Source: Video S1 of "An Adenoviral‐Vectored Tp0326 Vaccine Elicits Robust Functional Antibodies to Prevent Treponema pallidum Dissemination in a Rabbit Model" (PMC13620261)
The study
The authors immunise New Zealand White rabbits with a replication-defective adenovirus type 5 carrying the gene for TP0326, an outer membrane protein of the syphilis spirochete Treponema pallidum. They then inject live T. pallidum (Nichols strain) into the skin of the back and follow the lesions and the bacteria in them.

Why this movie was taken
It belongs to the low-dose challenge (100 organisms per site at eight sites), in which lesion exudates were swabbed with saline and examined live by dark-field microscopy. The text cites it for rabbits vaccinated intramuscularly that developed lesions; the file itself has no label, so the animal and group are not confirmed. The related figure is headed 21 days after challenge, but the sampling day of this movie is not stated. Single panel, no stain or fluorescent marker: anything that scatters light appears bright on black. The exudate can contain host cells and T. pallidum. 266 frames; frame interval, magnification and scale are not given.

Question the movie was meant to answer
Are T. pallidum present in the exudate, do they move, and where are they relative to the host cells?

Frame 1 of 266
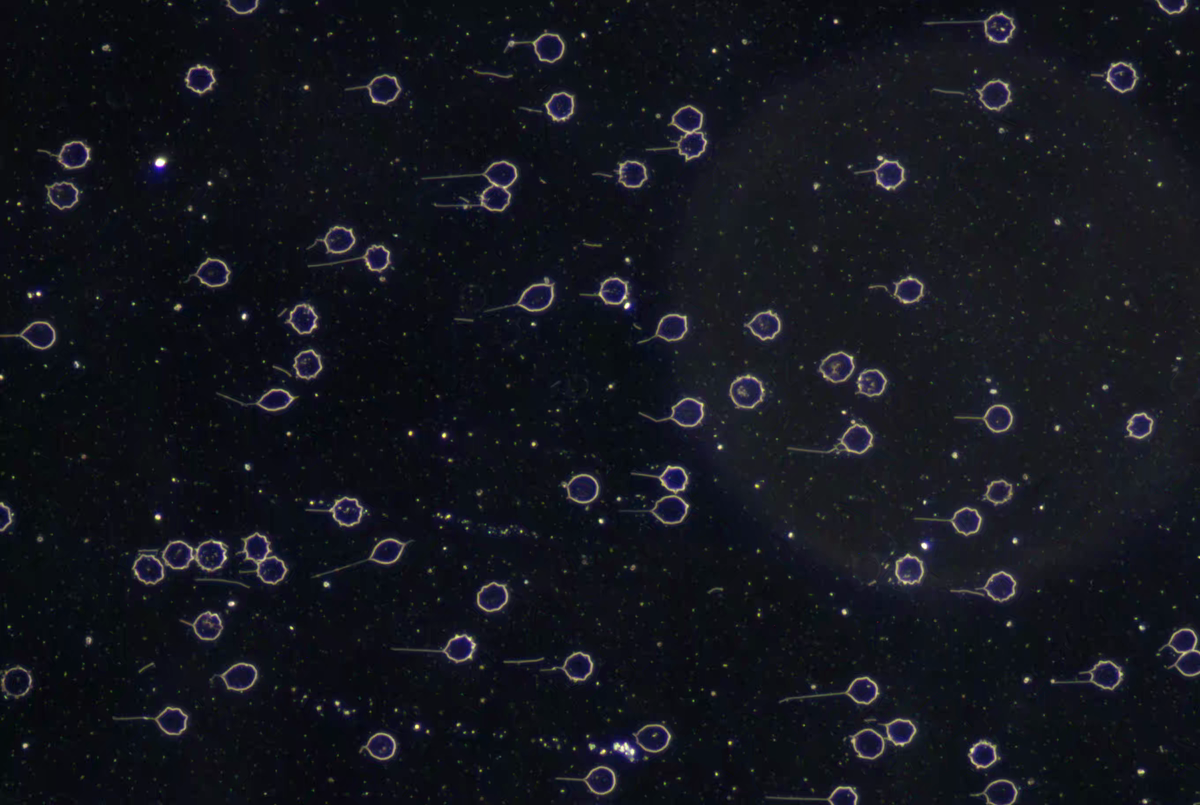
The exudate is a fluid sample of the rabbit's skin lesion, holding host cells and possibly *T. pallidum*, a spirochete about 0.2 µm thick and 6-15 µm long. Living treponemes rotate and flex by turning flagella enclosed in the periplasm, and they adhere to host cells through outer membrane proteins. The movie asks whether such bacteria persist in this lesion, whether they move, and whether they are free or cell-associated.

Most host cells here are probably erythrocytes: they are uniform, with a thin scattering rim and little internal structure. Many have become crenated, a shape known from red cells in saline against glass; a few contain granular material.

Many cells carry a fine thread, and nearly all threads point the same way, suggesting that flow has aligned them. If these are rabbit red cells, roughly 6-7 µm wide, many threads fall within treponemal length, so they could be bacteria attached by one end. However, several cells taper into a teardrop where the thread begins, as membrane does when drawn into a tether between a drifting cell and the glass. A few short, curved threads lie free and are candidate treponemes, but no coils are resolved. One frame cannot show motility; independent bending or rotation would favour live spirochetes.

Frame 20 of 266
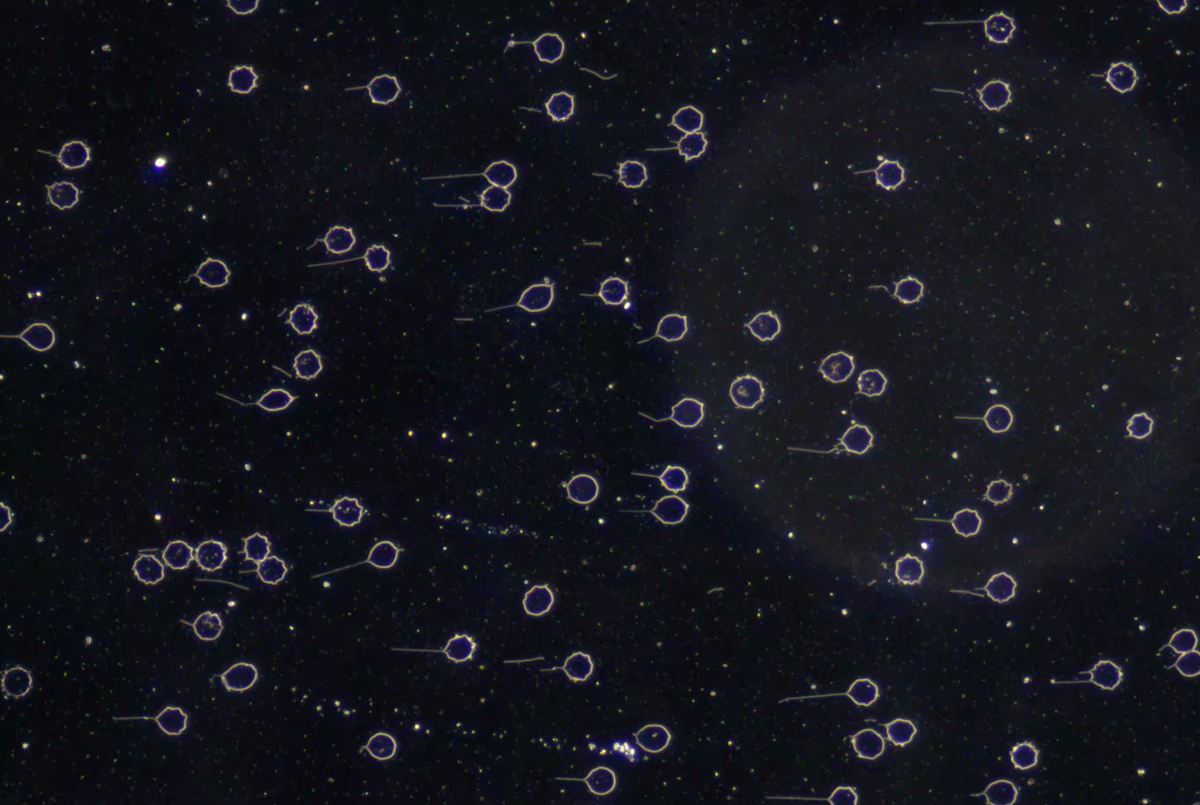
Liquid is flowing through the exudate while most host cells stay anchored. Three threadless cells drift in the same direction at similar speeds, but cells with threads hold position and their threads point upstream. A bacterium attached to a cell only by one end should trail downstream, so that reading from my first note is weakened. The threads look more like moorings under tension, either membrane tethers drawn from the cell or treponemes stuck to both cell and glass.

One lemon-shaped cell shows that tension directly. It sits still between a long upstream thread and a short, thin downstream one until, in the single step from frame 19 to 20, the downstream connection lets go. The cell rounds up and jumps about a tenth of its diameter toward the upstream thread, as an elastic cell would when one of two opposed pulls is lost.

One free thread, the best *T. pallidum* candidate so far, travels more than twice as far as the drifting cells and changes curvature. It follows the current, so faster flow farther from the glass, plus tumbling, could explain this without swimming. A second, shorter free filament also drifts with the current and reaches the upstream side of an anchored cell. Other short threads stay put, probably stuck to glass.

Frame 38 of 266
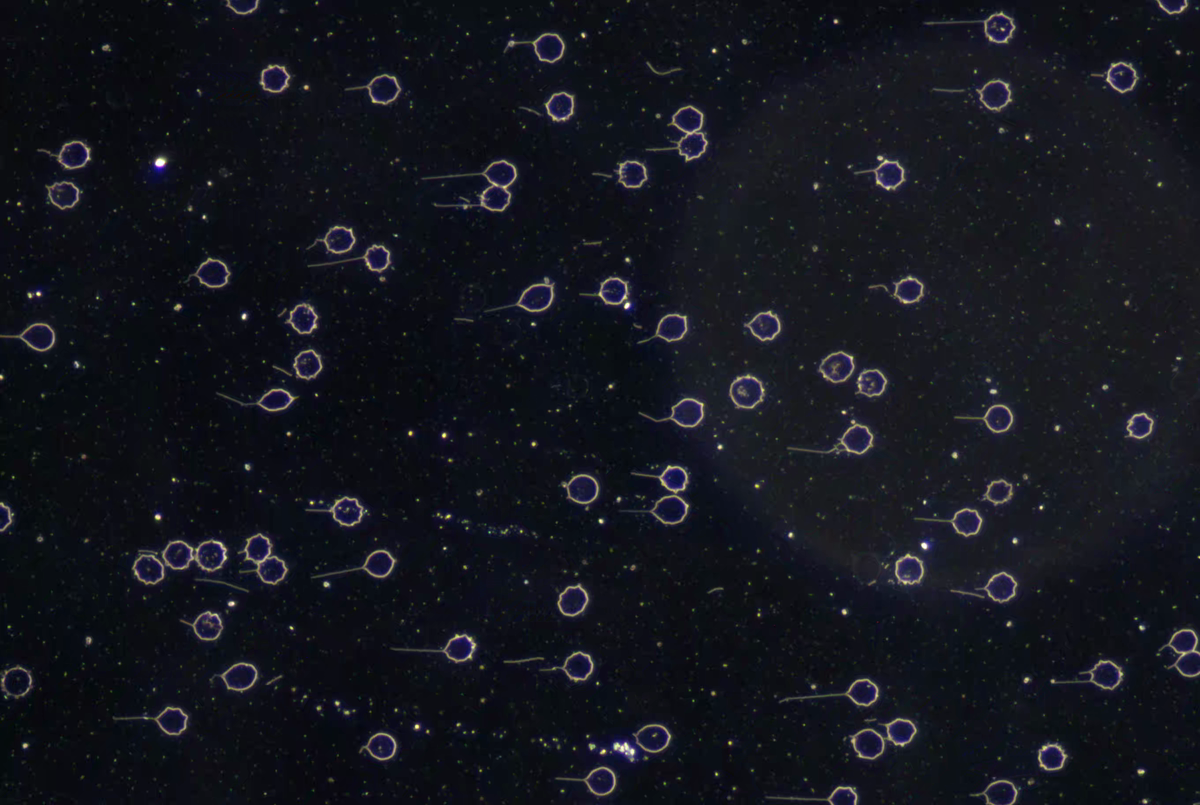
The current now acts on the former lemon-shaped cell through a single mooring. Freed of its downstream connection, the rounded cell swings gradually toward the flow line while the thread's far end stays fixed, probably on the glass. The thread also shortens, by about a seventh since the release, drawing the cell slightly upstream against the current. Recoil of a stretched membrane tether would do this; a spirochete of fixed length would have to slide along or beneath the cell to appear shorter.

The free candidate treponeme continues downstream at roughly twice the pace of the three drifting cells, going from wavy to nearly straight to a shallow V. A flexible spirochete would look like this, but tumbling in shear could also change its projected shape, and it never departs from the flow.

The second, shorter filament, which had drifted in from upstream, passes an anchored cell. It overlaps the cell's upstream side, is lost against its margin for a few frames, then emerges on the downstream edge and moves away. It therefore did not detach from this cell, and the encounter produced no lasting adhesion.

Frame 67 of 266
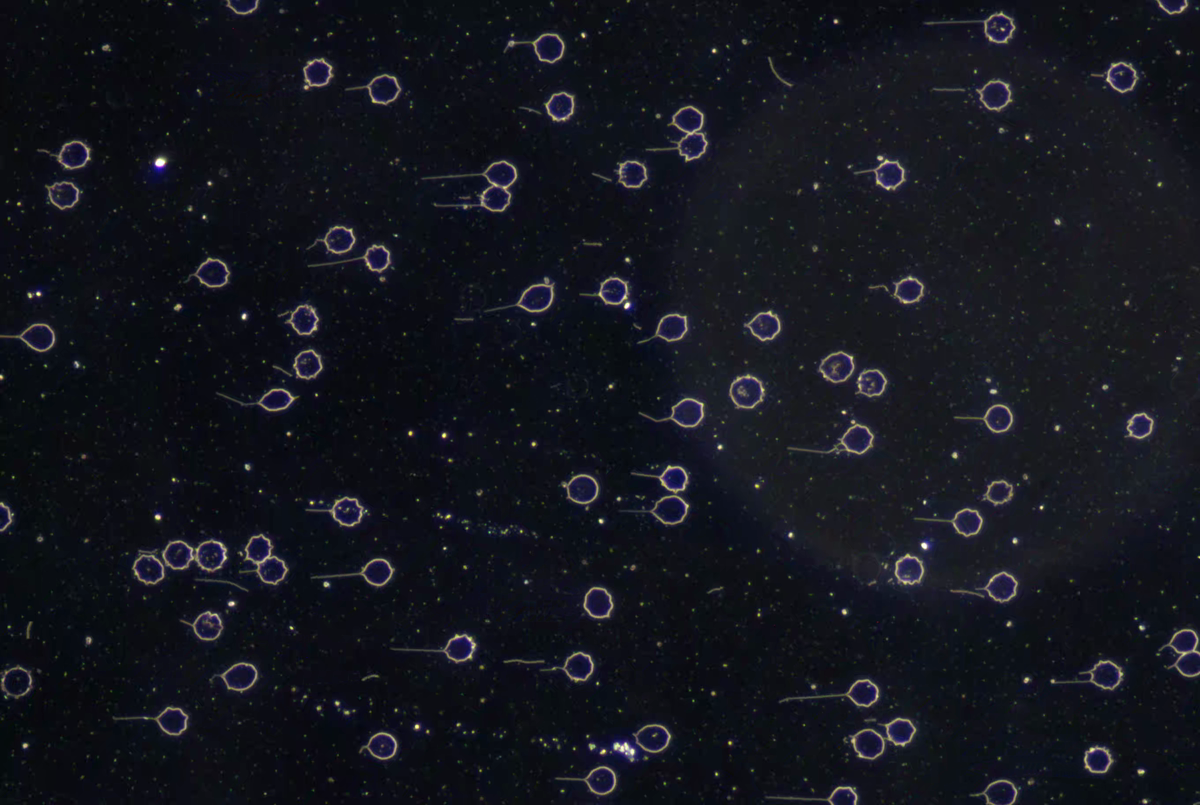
The current still carries everything that is loose. The first free thread, now mostly across the flow, changes from a shallow V to a hooked arc. The second, already clear of its cell, goes from short and straight to curved. Both may be flexible *T. pallidum*, though the second is only about two-thirds of a cell diameter long, short for a treponeme. They travel downstream at comparable speeds, more than twice as fast as the drifting cells, so tumbling and bending in shear still explain them without swimming. A third short thread enters from upstream, lying across the flow, so free candidates keep arriving.

The three drifting cells no longer move alike. One covers little more than half the distance of the others while its outline shifts between rounded and slightly elongated, probably because it is rolling near the glass or touching it weakly.

The tethered cell swings closer to the flow line, its thread's far end still fixed and the thread still shortening slightly. Most other anchored cells and taut threads hold still. One filament lying just upstream of an anchored cell does bend: its upstream end stays pinned while its free downstream end wanders by about a tenth of a cell diameter, which thermal motion or a live treponeme could produce.

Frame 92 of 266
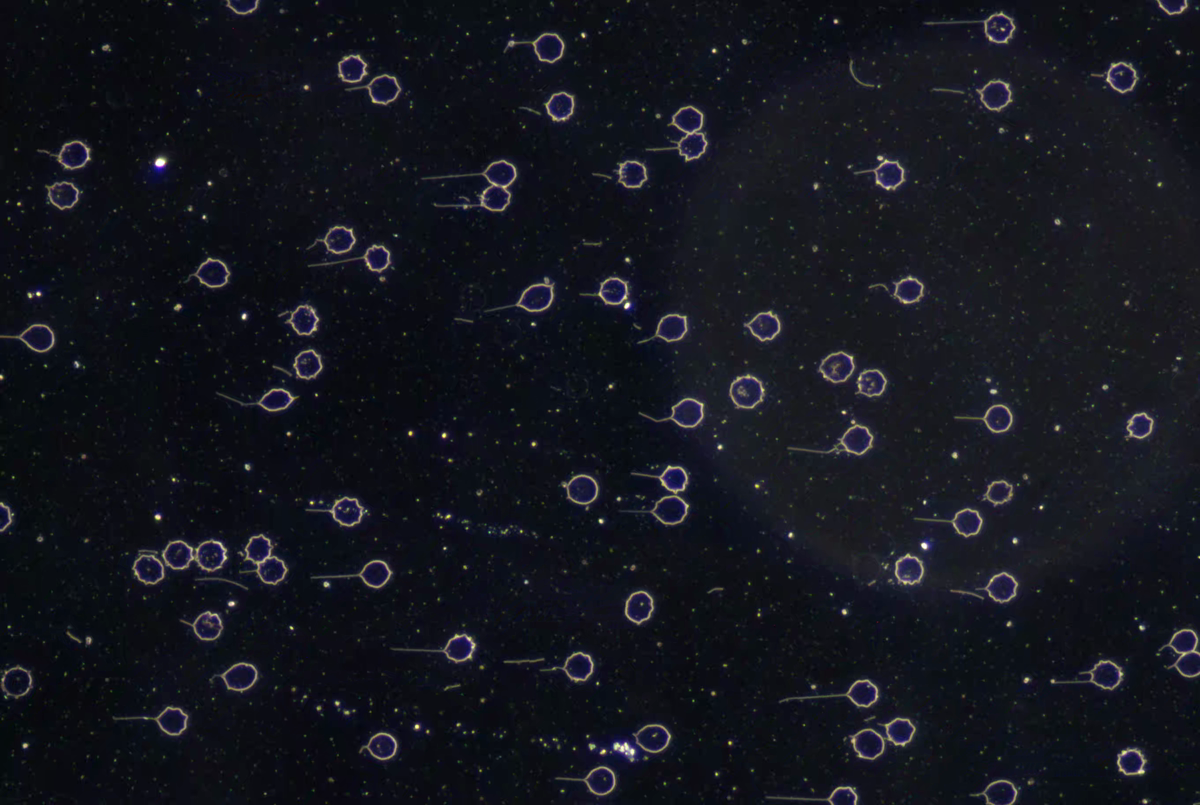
The current still moves the loose material, while one stationary short thread flexes in place. It stays downstream of the drifting central cell as its shape shifts from a slanted wave to a shallow arch, with its upstream end fixed and its downstream end free; it has varied by a similar amount since the first frames. A live *T. pallidum* held to the glass could do this, but so could thermal motion or fluctuating shear.

The first two free threads again travel equally far, about twice as far as the drifting cells. The first straightens and re-bends into a deep arc; the second straightens and changes tilt. Such repeated bending shows flexible filaments, but not what powers it. The third covers only about half their distance, so it probably lies in slower fluid nearer the glass.

The drifting cells now move at more similar speeds. The central one changes from round to oval while a bright surface point shifts across it, supporting rolling. Anchored cells hold firm, their tethers neither breaking nor visibly lengthening.

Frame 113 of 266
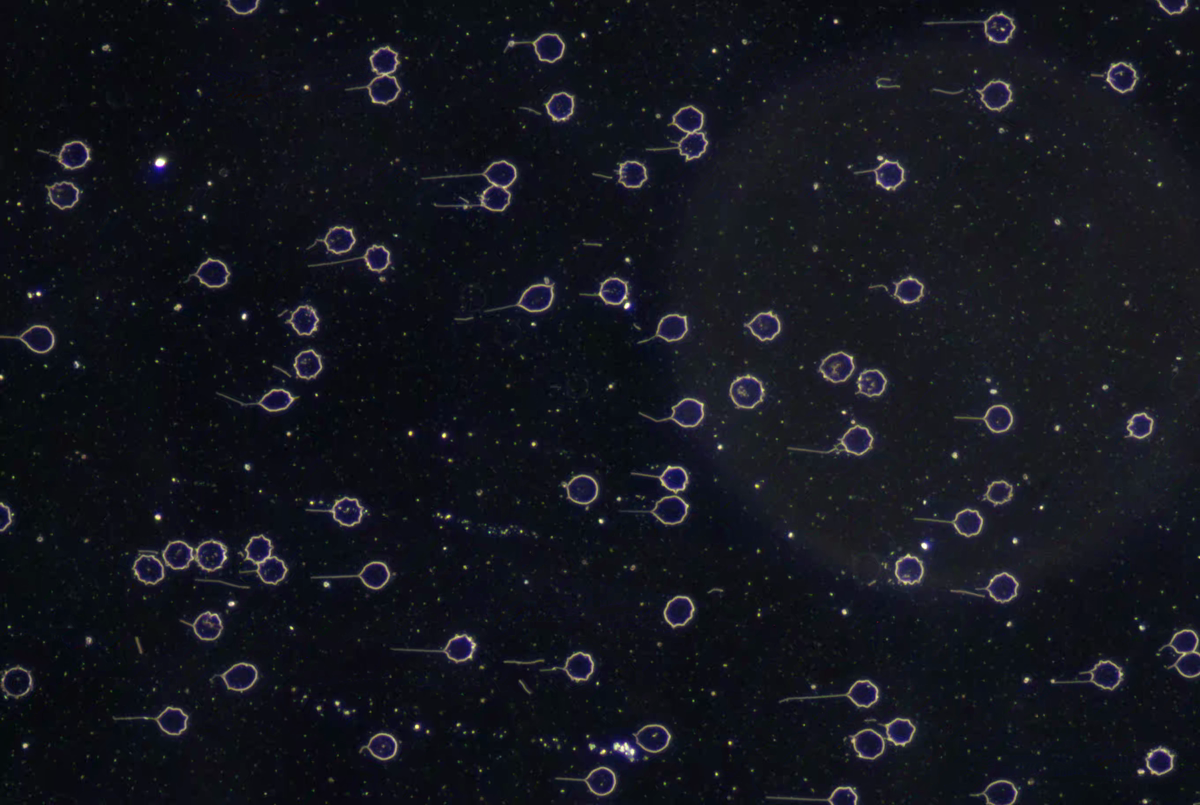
The first probable *T. pallidum* catches on a small particle fixed near the glass, and the current folds it there. As it drifts over the particle the filament kinks, then goes from deep arc to V to narrow hairpin, with its bend held at the particle from about frame 102 and its two arms trailing downstream. The leading arm grows at the expense of the other, as when a rope is drawn round a post, so drag is enough to explain the folding. The catch also explains why it loses its lead and moves no farther than the drifting cells, mostly early on. It shows a very flexible filament, not an actively swimming one.

The second thread still moves about twice as far as the cells while turning and bending. The third straightens across the flow and speeds up to nearly that pace, probably having risen into faster fluid. None moves against the current, so swimming remains unproven.

The stationary thread beyond the central cell keeps varying between slant and arch by about as much as before, without leaving its place. One drifting cell comes to touch an anchored cell but keeps moving, so the contact has not arrested it. The tethers hold.

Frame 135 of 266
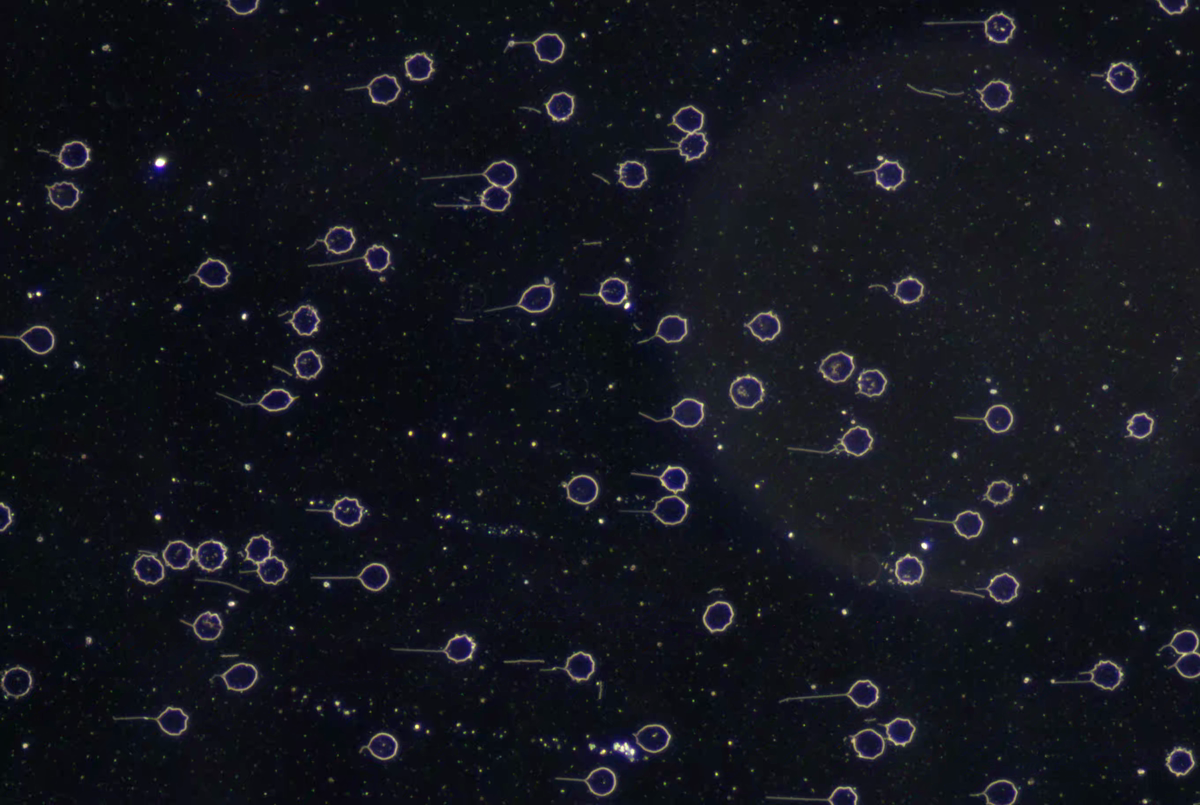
The first probable *T. pallidum* slips off the particle that had caught it. Its bend stays at the particle until about frame 124 while the leading arm keeps lengthening and the other shortens; then the short arm comes round, the filament is free by about frame 126, and the particle remains behind. This looks like passive sliding round a post under drag, with elastic straightening; nothing requires active flexing. By the end it lies extended along the flow, its leading part overlapping the thread of an anchored cell; the overlap may be projection rather than adhesion.

The second free thread again covers about twice the cells' distance and ends hooked. The third swings from across to along the flow and is now the fastest. Neither leaves the current.

The drifting cell that touched an anchored neighbour has separated from it, so red-cell contact here does not cause lasting adhesion. The central cell draws alongside the stationary arched thread without displacing it, which fits a filament fixed to the glass. Another drifting cell slows to about half the others' pace. The tethers hold.

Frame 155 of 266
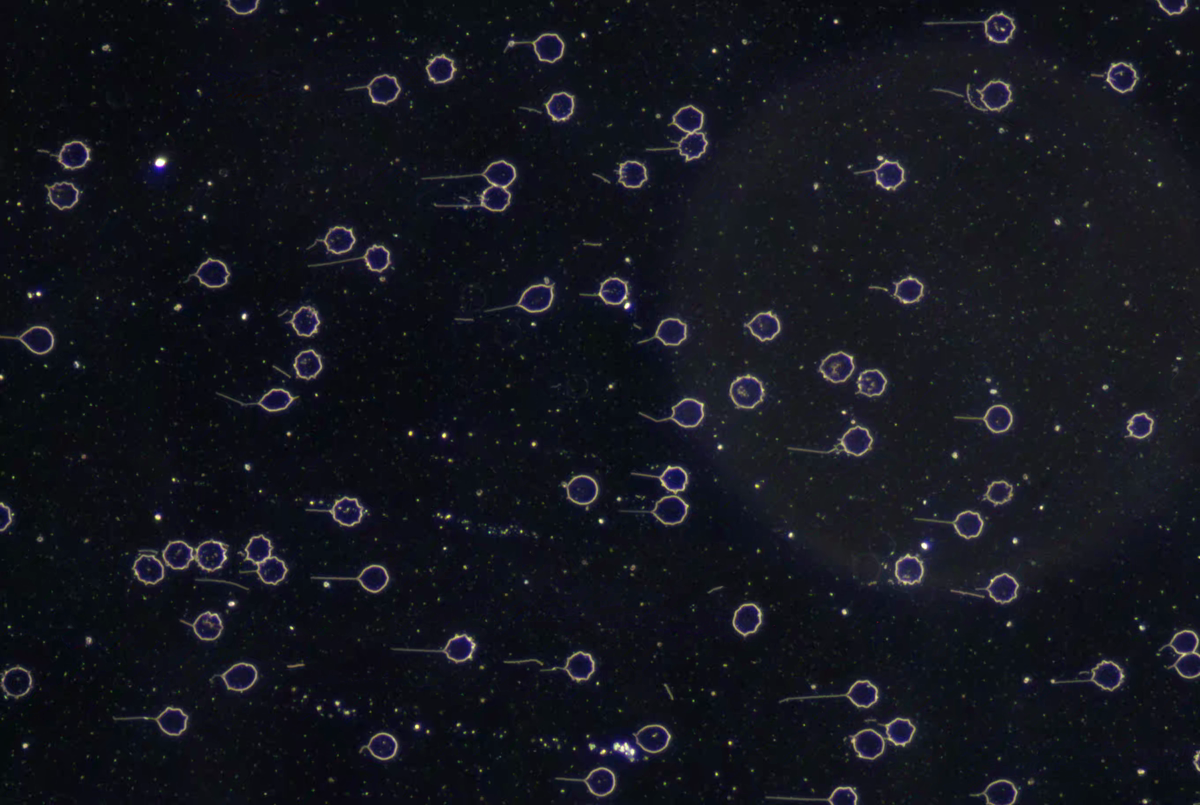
One anchored host cell loses one of its two moorings. A short thread that ran from the glass to the cell's upstream margin comes off the cell in the single step from frame 147 to 148. Its upstream end stays fixed and it does not retract; its freed end swings to the other side and back while the cell is still held by a longer thread. A membrane tether would tend to retract, so this behaves more like a separate filament that had bridged cell and glass, possibly a treponeme.

The first probable *T. pallidum* meets another host cell. It slides past that cell's anchored thread, which stays in place, and ends curved along the cell's upstream margin. The approach follows the flow, so the current could have delivered it without swimming, and the cell may simply be deflecting it. *T. pallidum* is known to adhere to host cells, but binding here would require it to stay put.

The second and third free threads each travel at least twice as far as the drifting cells, consistent with passive transport. The stationary arched thread tilts back to a slant as the central cell moves past; it has done this before without a cell nearby, so the passing cell need not be the cause.

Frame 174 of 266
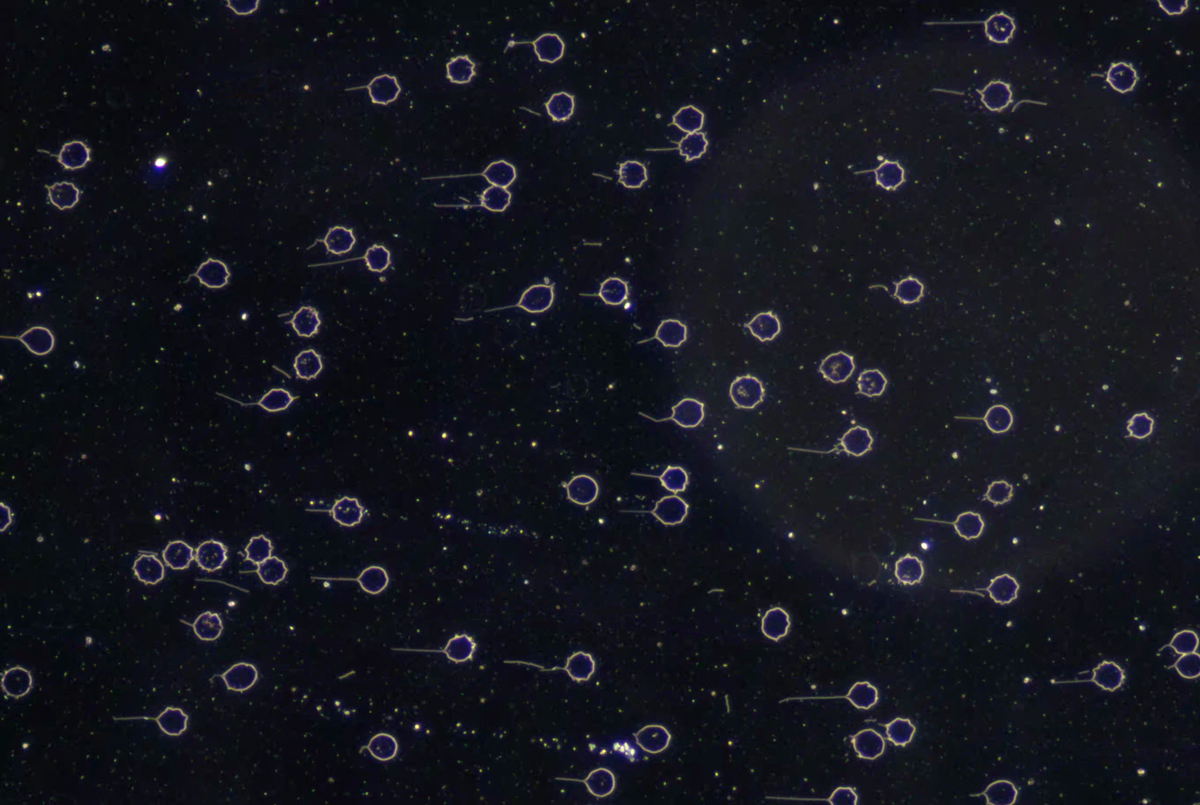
The current carries the first probable *T. pallidum* round the host cell it met, so that encounter was not lasting adhesion. The filament bends along the cell's margin from the upstream to the downstream side, partly lost against the rim, without slowing, and ends downstream as a shallow arc while the cell and its anchored thread stay put.

Passive transport still accounts for the three free filaments: each moves about twice as far as the drifting cells. The second appears to fold and reopen, ending nearly straight across the flow, and the third turns from along the flow to oblique and partly back.

Fixed filaments keep bending. The short stationary one alternates between slanted and shallow-arched as the central cell moves farther away, so disturbance by that cell is now less convincing. A longer one, pinned to the glass just upstream of an anchored cell, swings its free downstream end by nearly a fifth of a cell diameter until it reaches that cell's short thread. The filament recently released from its host cell also waves at its free end. Live treponemes stuck to glass could flex this way, but thermal motion or fluctuating flow acting on a free end could too.

